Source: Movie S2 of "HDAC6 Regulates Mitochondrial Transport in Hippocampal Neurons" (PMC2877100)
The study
The authors film fluorescently tagged mitochondria in axons of living primary hippocampal neurons (rat cultures, according to the methods for mitochondrial isolation) and test whether HDAC6, a mainly cytoplasmic enzyme that removes acetyl groups from tubulin, and the kinase GSK3β play a part in mitochondrial transport.

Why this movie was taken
It is the middle part of a three-hour recording of an axon segment: one hour before drug, then the first and second hours after adding tubacin (20 µM), a specific HDAC6 inhibitor. This file is the first hour after the drug. Mitochondria are labelled red with MitoTurboRFP, delivered by lentivirus; nothing else is labelled. Single panel, widefield fluorescence, 63× oil objective, 37 °C, one frame every 10 s. The printed clock (h:min:s) runs from 00:00:00 to 00:59:49. No scale bar is shown; the direction of the cell body is not stated.

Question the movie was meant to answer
How do mitochondria in the axon behave during the first hour in tubacin, and does this differ from before the drug?

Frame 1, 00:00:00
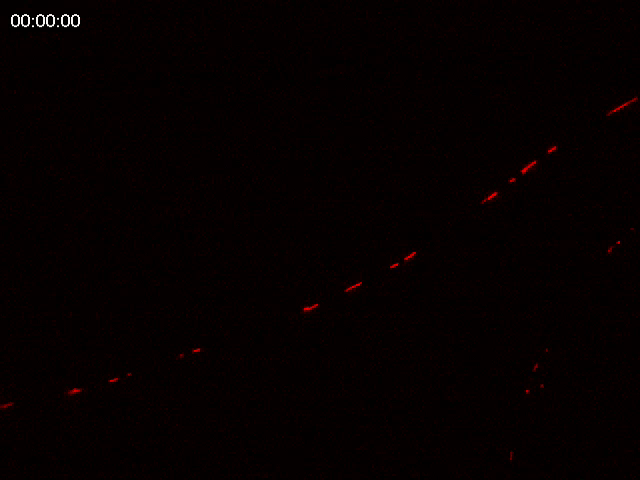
An axon feeds distant sites with ATP and calcium buffering by spacing out mitochondria and moving some of them along its microtubules. In other neuronal work, kinesin-1, linked through Miro and TRAK adaptors, carries them outward and dynein carries them back, while anchors such as syntaphilin hold most of them in place (PMC4930613); typically only a minority move at any time. HDAC6 removes acetyl groups from α-tubulin. Blocking it with tubacin should raise tubulin acetylation. Deacetylated tubulin has been found to bind less motor protein in neurons (PMC6742654), although acetylation alone does not make purified kinesin-1 run faster or farther (PMC3411631). The film therefore asks whether more mitochondria start moving, or move longer, as the drug acts.

At the start of this drug hour, the axon holds about fifteen separate mitochondria in single file, since MitoTurboRFP marks only the organelles and leaves the axon itself dark. They range from short grains to rods aligned with the axon, the longest being the uppermost one, with long empty stretches between clusters. A few smaller, dimmer mitochondria lie in what are probably other neurites nearby. This is a normal-looking, unfragmented spread, but one frame cannot separate parked from travelling organelles. Without the cell body's direction, movement cannot be called anterograde or retrograde, and the pre-drug comparison lies in another file.

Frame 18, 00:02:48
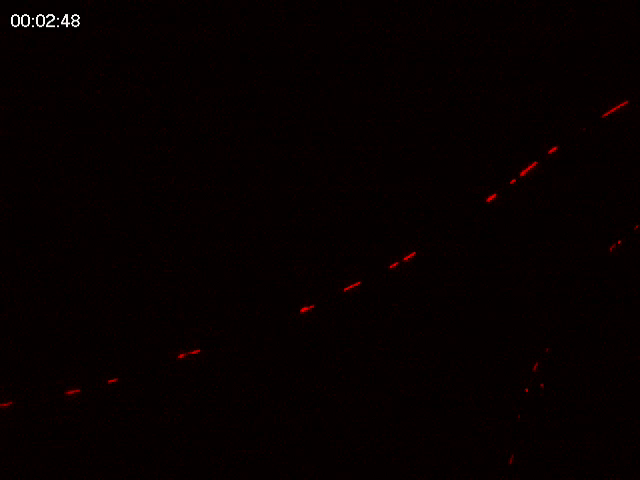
The axon is already running two-way traffic through a largely parked population. At least two small, dim mitochondria run from the stretch near the uppermost rod toward the opposite end, crossing most of the visible segment in under three minutes. They start well apart, and the follower has caught the leader by about 02:30, so two cargoes on one axon can move at different speeds. They pass beside larger mitochondria that hold position, so those are not blocking the track. Meanwhile a small grain in the far cluster moves slowly the other way until it reaches a neighbouring pair. That pair now looks bulkier and nearly continuous, most likely because both runners, seen just short of it 20 s earlier, are overlapping it on top of the slow arrival. Docking or fusion need not be involved.

Opposite runs suggest that kinesin and dynein are both active, though which drives which is unknown. The uppermost rod only creeps in the main direction of travel, while a dim grain moves along a neighbouring neurite. Since such traffic is normal in untreated axons, none of this can yet be credited to tubacin.

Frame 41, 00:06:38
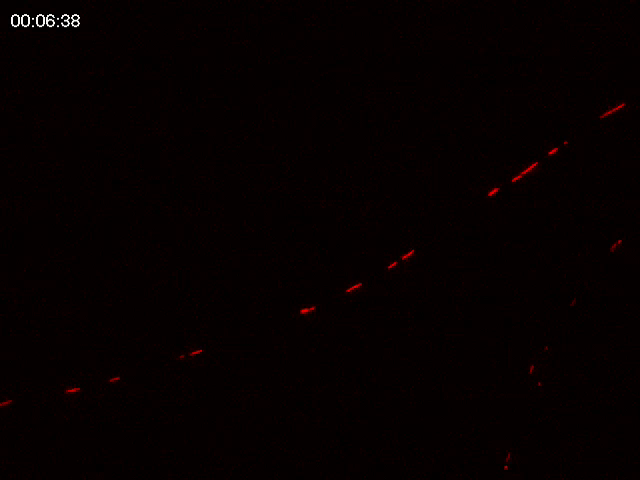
The axon keeps carrying small mitochondria while the larger ones hold their places. The two runners leave the far pair within about 10 s, pass the next two parked mitochondria and near the last one by 03:48, and each parked organelle regains its outline behind them. The larger member of the far pair, however, stays longer than at the start, probably because the slow reverse grain has passed the smaller member and now overlaps or docks against it. A much fainter runner probably crosses most of the segment between about 02:40 and 06:20, at a similar pace.

At about 05:30 another dim grain sets out from the uppermost rod in the same direction, and by 06:38 it approaches the next parked mitochondrion. Further along the same cluster, a small mitochondrion has closed its gap with a long neighbour and stays in contact, though fusion cannot be resolved. The parked organelle beyond them shifts a short step the opposite way at about 05:00, perhaps through a brief pull by opposing motors.

In the neighbouring neurite, a grain advances unevenly and probably reaches the lowest rod, while a faint one runs upward by 06:38. Movement is stop-and-go, but no increase attributable to tubacin is evident yet.

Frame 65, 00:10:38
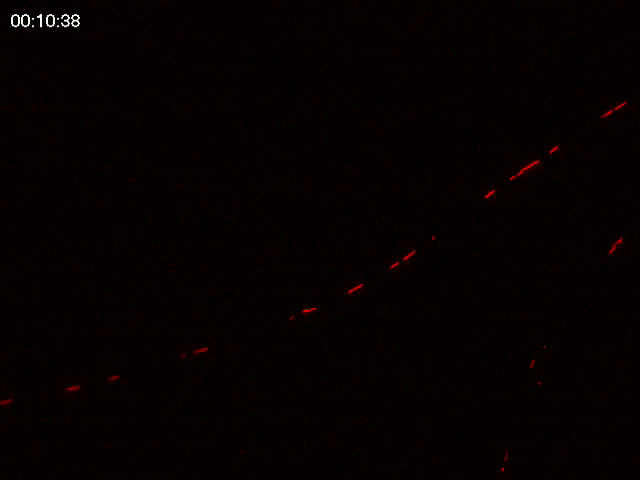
Long-range transport in the main axon remains the work of a single small mitochondrion, and it is now stalling. The dim grain near the upper rods starts, passes along the long rod, emerges beyond it and clears the next parked mitochondrion. Its steps then shorten until it nearly stops short of the middle pair, as expected if its motors disengage or an anchor or opposing motor engages.

In the neighbouring neurite, a short rod runs steadily the length of the visible stretch in about two and a half minutes, passing parked grains, then meets the upper rod, which looks longer and brighter. An earlier grain met that rod too, but its added length soon vanished, so contact need not mean fusion.

A grain now lies just beyond the once-bulky mitochondrion in mid-axon, which has thinned. Fission or the departure of an overlapping organelle would both fit. The uppermost rod also resolves into two pieces, though focus could contribute. Most mitochondria remain parked, so no tubacin response is evident.

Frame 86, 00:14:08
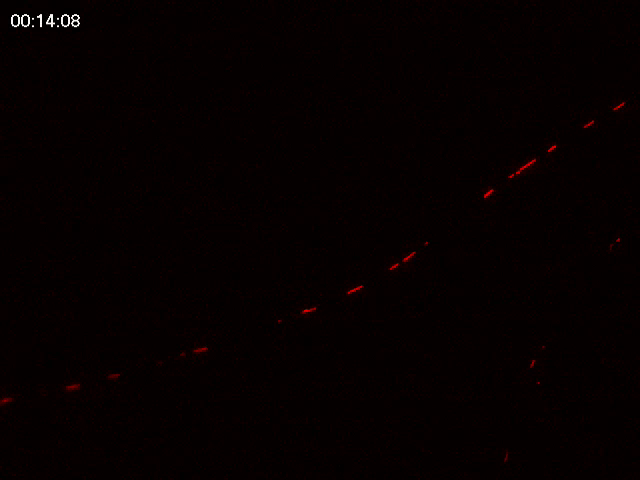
The axon now shows through-traffic beside one cargo that keeps changing direction. The grain that slowed short of the middle pair touches the pair at 10:48, backs away, touches it again at about 12:15, then backs off roughly twice as far before turning once more and closing in by 14:08. Shuttling for over three minutes within one stretch suggests opposing motors taking turns, rather than a fixed anchor.

Other small mitochondria run past it. A bright one leaves the uppermost stretch at about 11:00, meets the shuttling grain near 12:38 and by 14:08 lies between the mid-axon mitochondrion and the far pair, unless the two swapped identity where they met. A fainter one probably ran the same way just ahead. Further on, the grain beyond the thinned mid-axon mitochondrion reaches the far pair in about 130 s, and a faint one, probably the same, lies past that pair by 13:40.

The inner piece of the uppermost rod pulls away from its partner by more than its own length, slowly and then faster. The two are therefore separate organelles, whether parted by recent fission or merely abutting before. In the neighbouring neurite, the rod that met the upper one moves on out of view, leaving two faint grains and arguing against lasting fusion.

Net traffic is mostly one-way, but large mitochondria stay parked, and such bursts can occur without tubacin.

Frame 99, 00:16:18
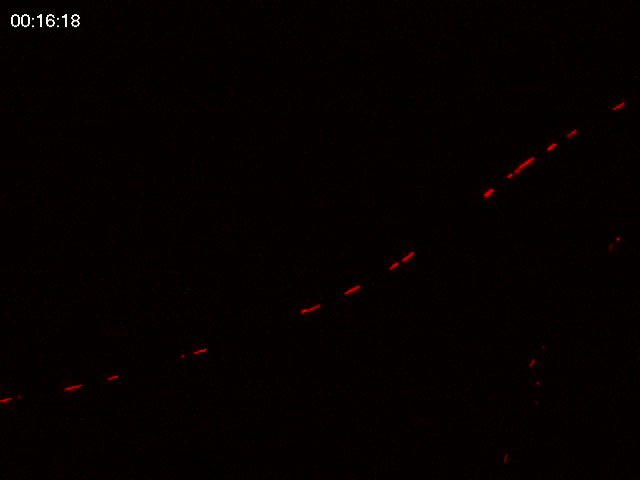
Small mitochondria keep hopping along the axon from one parked organelle to the next. The grain that had been shuttling short of the middle pair commits to the convoy direction and enters the pair within about 20 s, briefly making its upper rod look longer. It emerges beyond the pair by 15:18, crosses the next rod, and by 16:18 lies against the mid-axon mitochondrion, which now looks longer. The rods it leaves regain their earlier outlines, so these contacts are probably overlap in passing rather than stable fusion.

Further on, the convoy's leading grain lingers beyond the far pair until a faster follower passes through that pair and catches it by about 15:20. Two grains then move on, and by 16:18 one nears the last organelle in view while the other has reached only the one before it. Larger cargo can move too: the piece separated from the uppermost rod creeps, pauses for about a minute, then advances faster, as if its motors re-engaged. In the neighbouring neurite, a faint grain runs toward the parked cluster.

All main-axon runs in these two minutes go the same way, but one motor's dominance here need not reflect tubacin.

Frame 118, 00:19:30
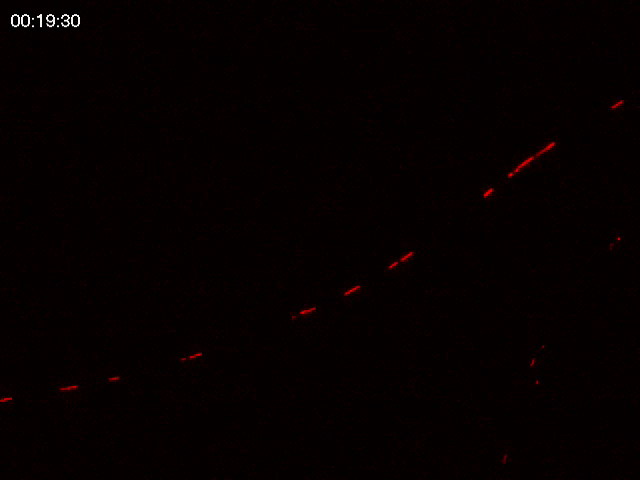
A larger mitochondrion now shows the same stop-and-go transport as the grains. The piece that split from the uppermost rod reaches the next parked organelle by 16:48, overlaps it almost completely and stalls there for about a minute. Around 19:00 a thin extension emerges on the far side, and by 19:30 it bridges to the longest rod. Most likely one of the two organelles is moving on, its motors re-engaged after a pause, though which one cannot be told. The near-continuous line could be fusion, but close contact would look the same.

In mid-axon, the elongated mitochondrion shortens within about 40 s, and a faint grain lies just beyond it by 19:30. It is probably the earlier arrival, resuming after about two and a half minutes hidden. The larger member of the far pair hops toward its neighbour in a single step at 19:00 and stays there, so even a parked organelle can be pulled briefly. Beyond it, the second grain of the convoy stays against its host, which remains elongated.

In the neighbouring neurite, the faint runner probably crosses the parked cluster and continues upward. Pauses at parked mitochondria recur, but no clear tubacin effect has emerged.

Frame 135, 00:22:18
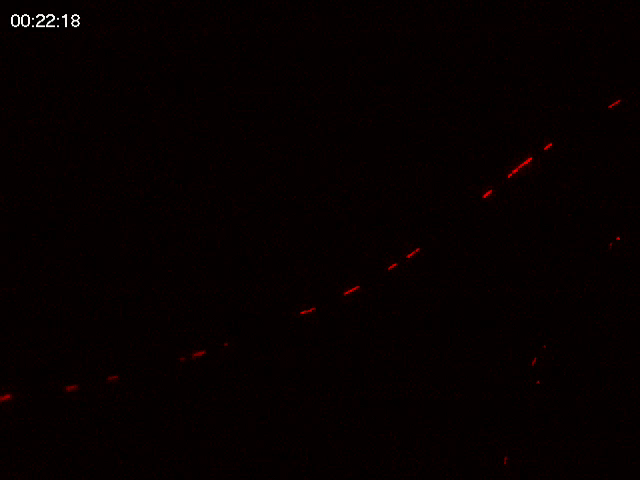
Transport stays stop-and-go in the axon, but runs steadily in the neighbouring neurite. The thin bridge to the longest rod gives way by 20:30, leaving a short organelle outside a clear gap while the rod keeps its length and briefly looks thicker. One mitochondrion has most likely advanced to lie alongside the rod, so the near-continuous line was contact, not lasting fusion.

The mid-axon grain runs freely, with a halt of about 30 s, then from 21:20 slows to a creep short of the far pair, away from any parked organelle. Pauses therefore do not require a neighbour; local anchoring or motor detachment would suffice. Further on, the grain held against a parked organelle leaves it and reaches the last one within about a minute. Parked organelles also shift in single steps: the far pair's larger member hops back by about 20:10, and the middle pair's upper member hops the opposite way to the convoy at about 21:40. Brief pulls in either direction are thus possible.

In the neighbouring neurite, a short rod passes the parked grains, overlaps the upper ones at 21:48 and is gone 30 s later. Late broadening at the far end is probably defocus, not swelling. No clear tubacin effect has emerged.

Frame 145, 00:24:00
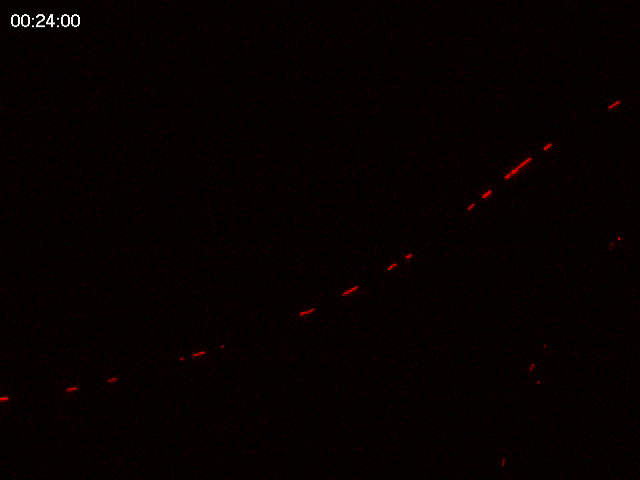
The axon now sends a small mitochondrion on a clear long run opposite to the convoy, so both transport directions remain available. Between 22:48 and 23:08 the upper member of the middle pair gives up its outer half, which pulls away toward the longest rod and leaves a short stub in place. Recent fission would fit, as would two organelles lying end to end, with only one engaging its motors.

The departing piece covers several of its own lengths within about 40 s, halts briefly around 23:30 in open axon, then advances to within about its own length of the parked organelle below the longest rod. That pause again needs no neighbour.

The grain short of the far pair barely moves, and a rod in the neighbouring neurite edges away from the upper grains. Far-end mitochondria look slim again, supporting defocus rather than swelling. Most others stay parked; one reversed run is no evidence of a tubacin effect.

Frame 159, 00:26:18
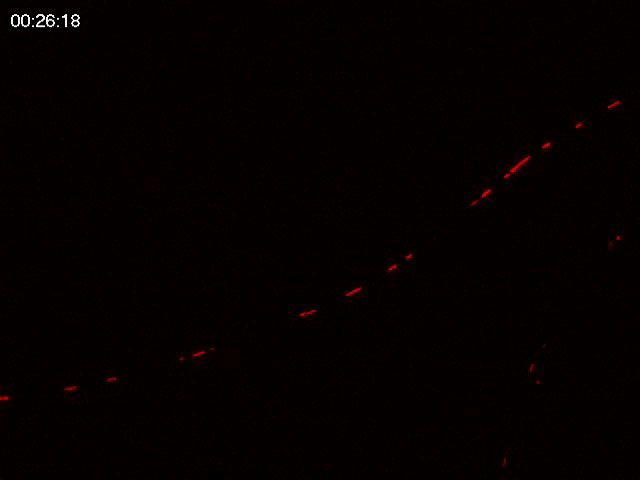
The mitochondrion that left the middle pair carries its reverse run through the whole upper cluster. It touches the parked organelle below the longest rod by 24:18, has passed it by 24:48 to extend the rod's lower end, and is hidden within the rod, slightly thicker, from 25:08 to 25:30. By 26:00 a similar small organelle emerges past the next parked mitochondrion and at 26:18 is in open axon heading for the uppermost rod. This is probably the same cargo: it comes out at the pace it went in, so the rod neither captured nor clearly slowed it.

As it emerges, a short piece is again distinct at the rod's lower end. This is probably the small neighbour that was separable there until about 22:00 rather than a product of fission. In the same half-minute a fainter grain leaves the rod's lower end in the convoy direction, and by 26:18 it has cleared the parked organelle below. Opposite cargoes therefore pass each other within the cluster.

The slow grain near the far pair speeds up and closes in on it, while the rod next to the middle pair edges the opposite way. The neighbouring neurite is quiet. Both directions are active, but mostly in small organelles, with no clear tubacin effect.

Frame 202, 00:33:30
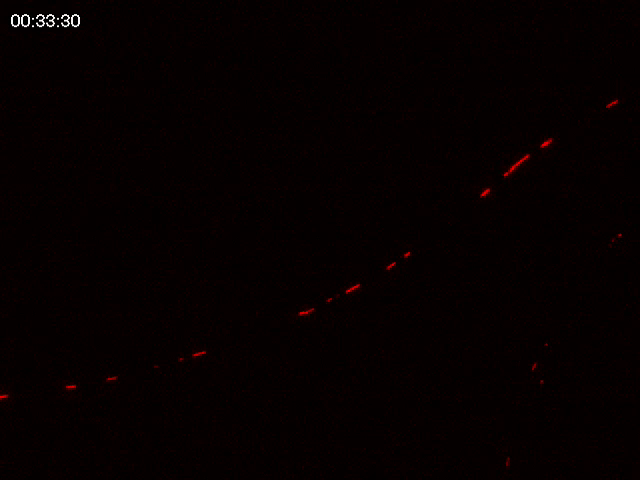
The axon's reverse run completes, and faster convoy runs follow. The reverse cargo overlaps the uppermost rod, emerges beyond it at 27:18 and leaves view, having run from the middle pair past the whole upper cluster in about four and a half minutes.

The convoy grain clears the middle pair by 27:30, the mid-axon mitochondrion by 28:38 and the far pair by about 29:20, and reaches the last organelle by about 31:10. No contact imposes a long stop, so parked mitochondria are not obligatory pause sites. It overtakes the slow grain, which only works its way through the far pair and then holds its place in open axon from 32:18 to 33:30, perhaps anchored or detached from its motors.

A faint grain crosses the gap above the middle pair from about 32:00. A brighter one comes past the uppermost rod at 31:30, covers about half the visible segment in two minutes, and draws level with the faint one beyond the next rod by 33:30. Another follows at 33:00 and overlaps the parked organelle near the uppermost rod, which looks longer for that reason. Cargoes on one axon thus travel at clearly different speeds, perhaps through different numbers of engaged motors.

Most large mitochondria and the neighbouring neurite stay put, so no clear tubacin effect has appeared.

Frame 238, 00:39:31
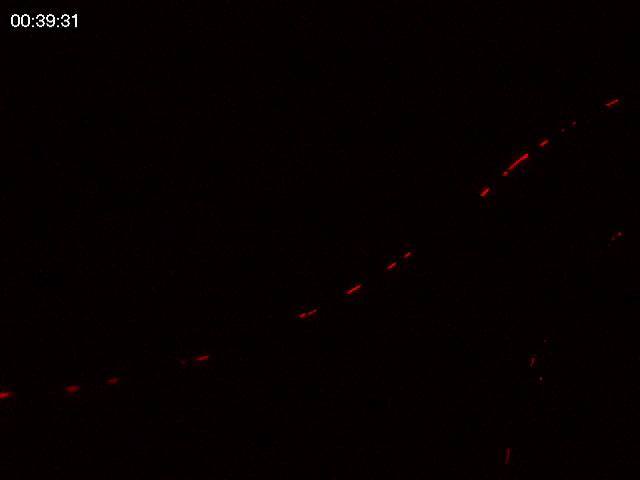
The axon sends three small mitochondria in turn through nearly the whole visible segment in the convoy direction, each in about three to four minutes. The first, last seen beyond the next rod, reaches the last organelle at about 35:00. The second passes the middle pair at about 34:40, is beyond the mid-axon mitochondrion by 35:30 and reaches the far end by 37:00. The third leaves the upper cluster at 36:31, touches the middle pair at 37:31 and the far pair at 38:31, and nears the last organelle by 39:20. Parked organelles lengthen only while a runner overlaps them.

The grain held beyond the far pair behaves differently: it edges forward from about 34:40, joins the next parked organelle by about 36:50, and a grain moves on beyond that organelle by 38:40. A pause of minutes is thus probably reversible, more like lost motor engagement than permanent anchoring. By 39:31 two more grains lie below the uppermost rod, at least one newly arrived in the convoy direction.

The mid-axon mitochondrion now resolves into two; fission or separating neighbours would both fit. Late far-end broadening looks like defocus. In the neighbouring neurite, a short rod enters from the lower end at about 38:30 and runs over the lowest parked rod. The large mitochondria remain parked, so no clear tubacin effect is evident.

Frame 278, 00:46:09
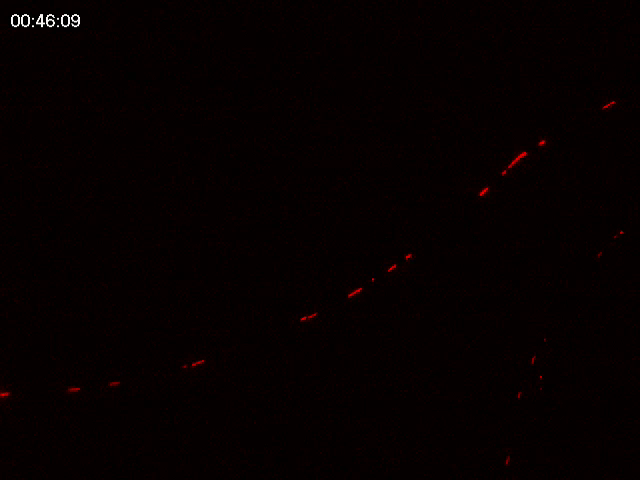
The axon sends two small mitochondria in the convoy direction at very different speeds. One of the two grains below the uppermost rod passes the middle pair by 40:40, is short of the far pair at 41:39 and probably nears the last organelle by 43:10. The other is lost in the longest rod, which looks thicker at 41:39, and a grain emerges past the next parked organelle at 42:49. It creeps, stands still in open axon for about a minute, then from 45:00 moves about three times faster than its earlier average, clearing the middle pair by 46:09. Faltering and then renewed motor engagement would explain this, since it halts away from neighbours and runs past them.

The neighbouring neurite shows a clear reversal. The short rod climbs from the lowest rod, crosses the parked cluster by about 41:50 and moves back and forth in the stretch above it for over two minutes. From about 44:50 it runs down again, recrosses the cluster and lies below it by 46:09. One organelle can therefore use both directions, probably as the opposing motor takes over. A faint grain runs up that stretch, and later another comes down from the upper end.

The large mitochondria stay parked, so this local burst is not yet a tubacin effect.

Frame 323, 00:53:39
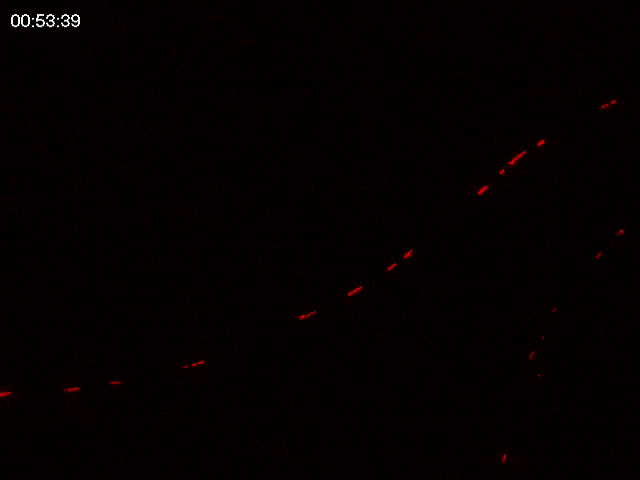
The axon keeps delivering small mitochondria in the convoy direction, and one of them probably sustains its run through most of the visible segment. The grain beside the middle pair is in open axon beyond the mid-axon mitochondrion at 48:39, past the far pair by 50:01, and probably nears the last organelle at 52:19.

A faster one leaves the uppermost rod at about 50:00 and crosses to beyond the mid-axon mitochondrion by 52:40, then approaches the far end by 53:39. It takes less than four minutes where the earlier grain took more than eight from the upper cluster, with no stop at any parked organelle. At 51:09 it is just past the parked organelle below the longest rod while another grain lies just before it. That second, brighter grain halts beyond the same organelle for about 50 s, then runs to the middle pair, whose upper member is bulkier at 53:39 through this overlap. Same track, different pauses: the stop depends on the cargo, not the site alone.

The uppermost rod again resolves into two pieces, through fission or separating neighbours.

In the neighbouring neurite, the descending short rod wavers but drifts down to the lowest rod by 52:19. Above, a grain shifts back and forth over a short stretch, perhaps pulled by opposing motors.

Most large mitochondria stay parked, so there is still no clear tubacin effect.

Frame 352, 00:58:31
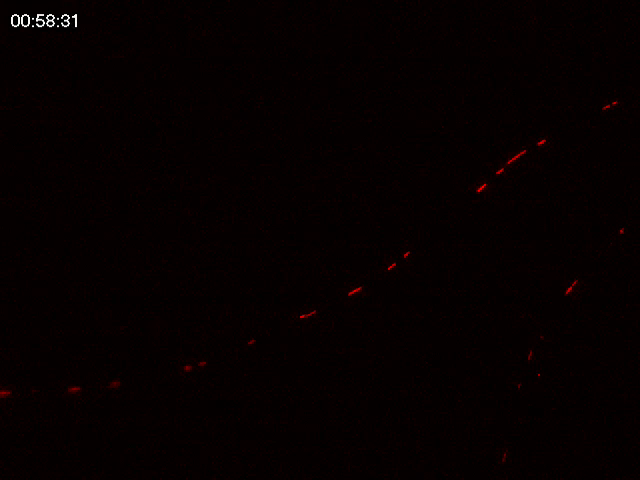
The axon carries one more small mitochondrion in the convoy direction, and it slows while among the parked organelles. The extra bulk on the middle pair's upper member passes to the lower member by 54:31, then a grain appears beyond it and halts for about 30 s. It overlaps the next rod at about 56:20, halts again in the open gap beyond, and overlaps the mid-axon mitochondrion at 57:39. It then moves about twice as fast to reach open axon by 58:31. Both halts fall between organelles rather than on them, so intermittent motor engagement explains them better than a block. Each host regains its shape, supporting passing overlap rather than fusion. Nearer the far end, a faint grain lingers before the last organelle.

In the neighbouring neurite, a short rod descends, pauses from about 56:01, and a brighter organelle catches up with it by 58:31; contact or fusion would look alike. Below the parked cluster, a grain descends until 55:19, then slowly reverses, probably as the opposing motor takes over.

As the hour closes, most large mitochondria remain parked. Traffic is lively, but without the pre-drug hour its rate cannot be attributed to tubacin.

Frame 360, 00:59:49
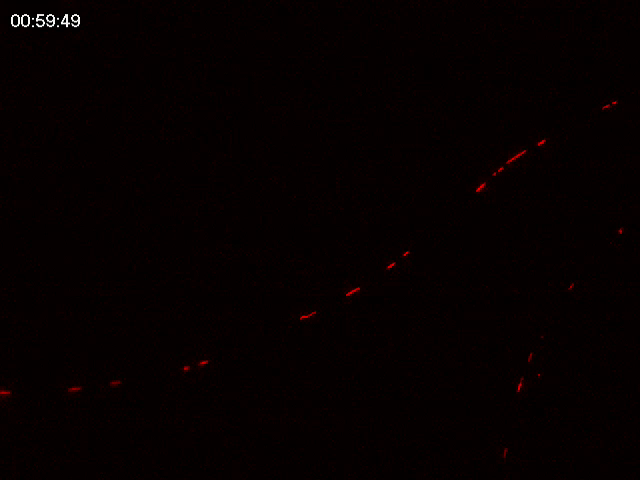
The neighbouring neurite shows two mitochondria on the same stretch behaving differently: one runs past another that has paused, so the stop probably belongs to that organelle, through its motors, its anchors or its own microtubule, and not to a block of the whole process. The brighter organelle separates ahead of the paused rod by 58:39, ruling out lasting fusion at that contact. It reaches the parked cluster by 59:01, briefly lengthens the short rod there, then emerges beyond it and overlaps the grain below. The overtaken rod holds until about 59:19, then takes a short step down.

In the main axon, the convoy grain slows before the far pair and joins its nearer member by 59:39, making that organelle longer; passing overlap is likely, given earlier runs. A small grain also separates below the longest rod's lower piece, through fission or emergence of hidden cargo.

Large mitochondria mostly remain parked. This hour shows sustained, mainly one-way traffic of small organelles, but whether tubacin increased it requires the pre-drug recording.

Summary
The axon keeps a mostly parked row of mitochondria as local ATP sources and calcium buffers, while motors carry a few others past them along microtubules. Most large mitochondria keep nearly the same places from 00:00 to 59:49. Small ones run through from the first minute. About fifteen cross the gap between the upper cluster and the middle pair in the convoy direction, the fast ones covering nearly the whole segment in three to four minutes (31:30 to 35:00, 33:00 to 37:00, 50:00 to 53:49), the slow ones pausing on the way. One crosses the other way, leaving the middle pair at about 23:00 and passing the uppermost rod out of view after 27:18. One grain shuttles before the middle pair from about 10:40 to 14:08 before going on. A larger piece of the uppermost rod separated around 14:08 and reached the longest rod by about 20:30. A neighbouring neurite carried traffic both ways, and a short rod there climbed, wavered and ran back down (38:30 to 52:19). Most contacts came apart, so passing overlap explains them better than lasting fusion.

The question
Largely answered for this one axon. In the first hour in tubacin, a minority of mitochondria, mostly small, move intermittently and mainly one way while large ones stay parked. In the pre-drug file (Movie S1), which shows the same axon shifted in the field, about five small mitochondria cross the same gap, all in the convoy direction, against about fifteen plus one reverse here (two against thirteen if only the brighter convoy runners are counted). Traffic is therefore about three times higher, though the darker background of the earlier file may hide some faint runners. The rise does not build up within the hour (six, five and four convoy crossings per 20 minutes), and runners pass from the first minute, so its onset is not seen. In the second drug hour (Movie S3), convoy crossings fall to about five, while reverse runs become more evident. In another axon, before and after the control compound niltubacin (Movies S7 and S8), I found only about one clear long run per hour. This fits an effect of tubacin but does not prove it: it is one axon, and bursts occur without drug. Mitochondria show no lasting fragmentation or swelling. Tubulin acetylation is not reported, and the cell body's direction is unknown, so neither HDAC6 inhibition nor a change in anterograde transport can be read here.

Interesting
1. Small mitochondria make nearly all the long runs. Large ones may have more anchors or opposing motors, or be harder to pull. The pattern is fairly certain, the cause is not. Kymographs of speed and run length against organelle size, with and without syntaphilin knockdown, would test this.

2. Part of an elongated mitochondrion sometimes leaves while the rest stays (about 14:08 and 23:00). Fission might release mobile cargo from an anchored parent, but abutting organelles would look the same; confidence is low. Matrix photoactivation to check continuity, super-resolution imaging and Drp1 inhibition would separate these.

3. Fast cargo passes straight through places where others stall or reverse (10:40 to 14:08, 33:30, 51:09). That makes the cargo's own motors and adaptors at least as important as the site. The behaviour is clear, the cause is not; local calcium acting through Miro could still contribute. Tracking many runners against calcium and presynaptic markers, with and without tubacin, would test this.

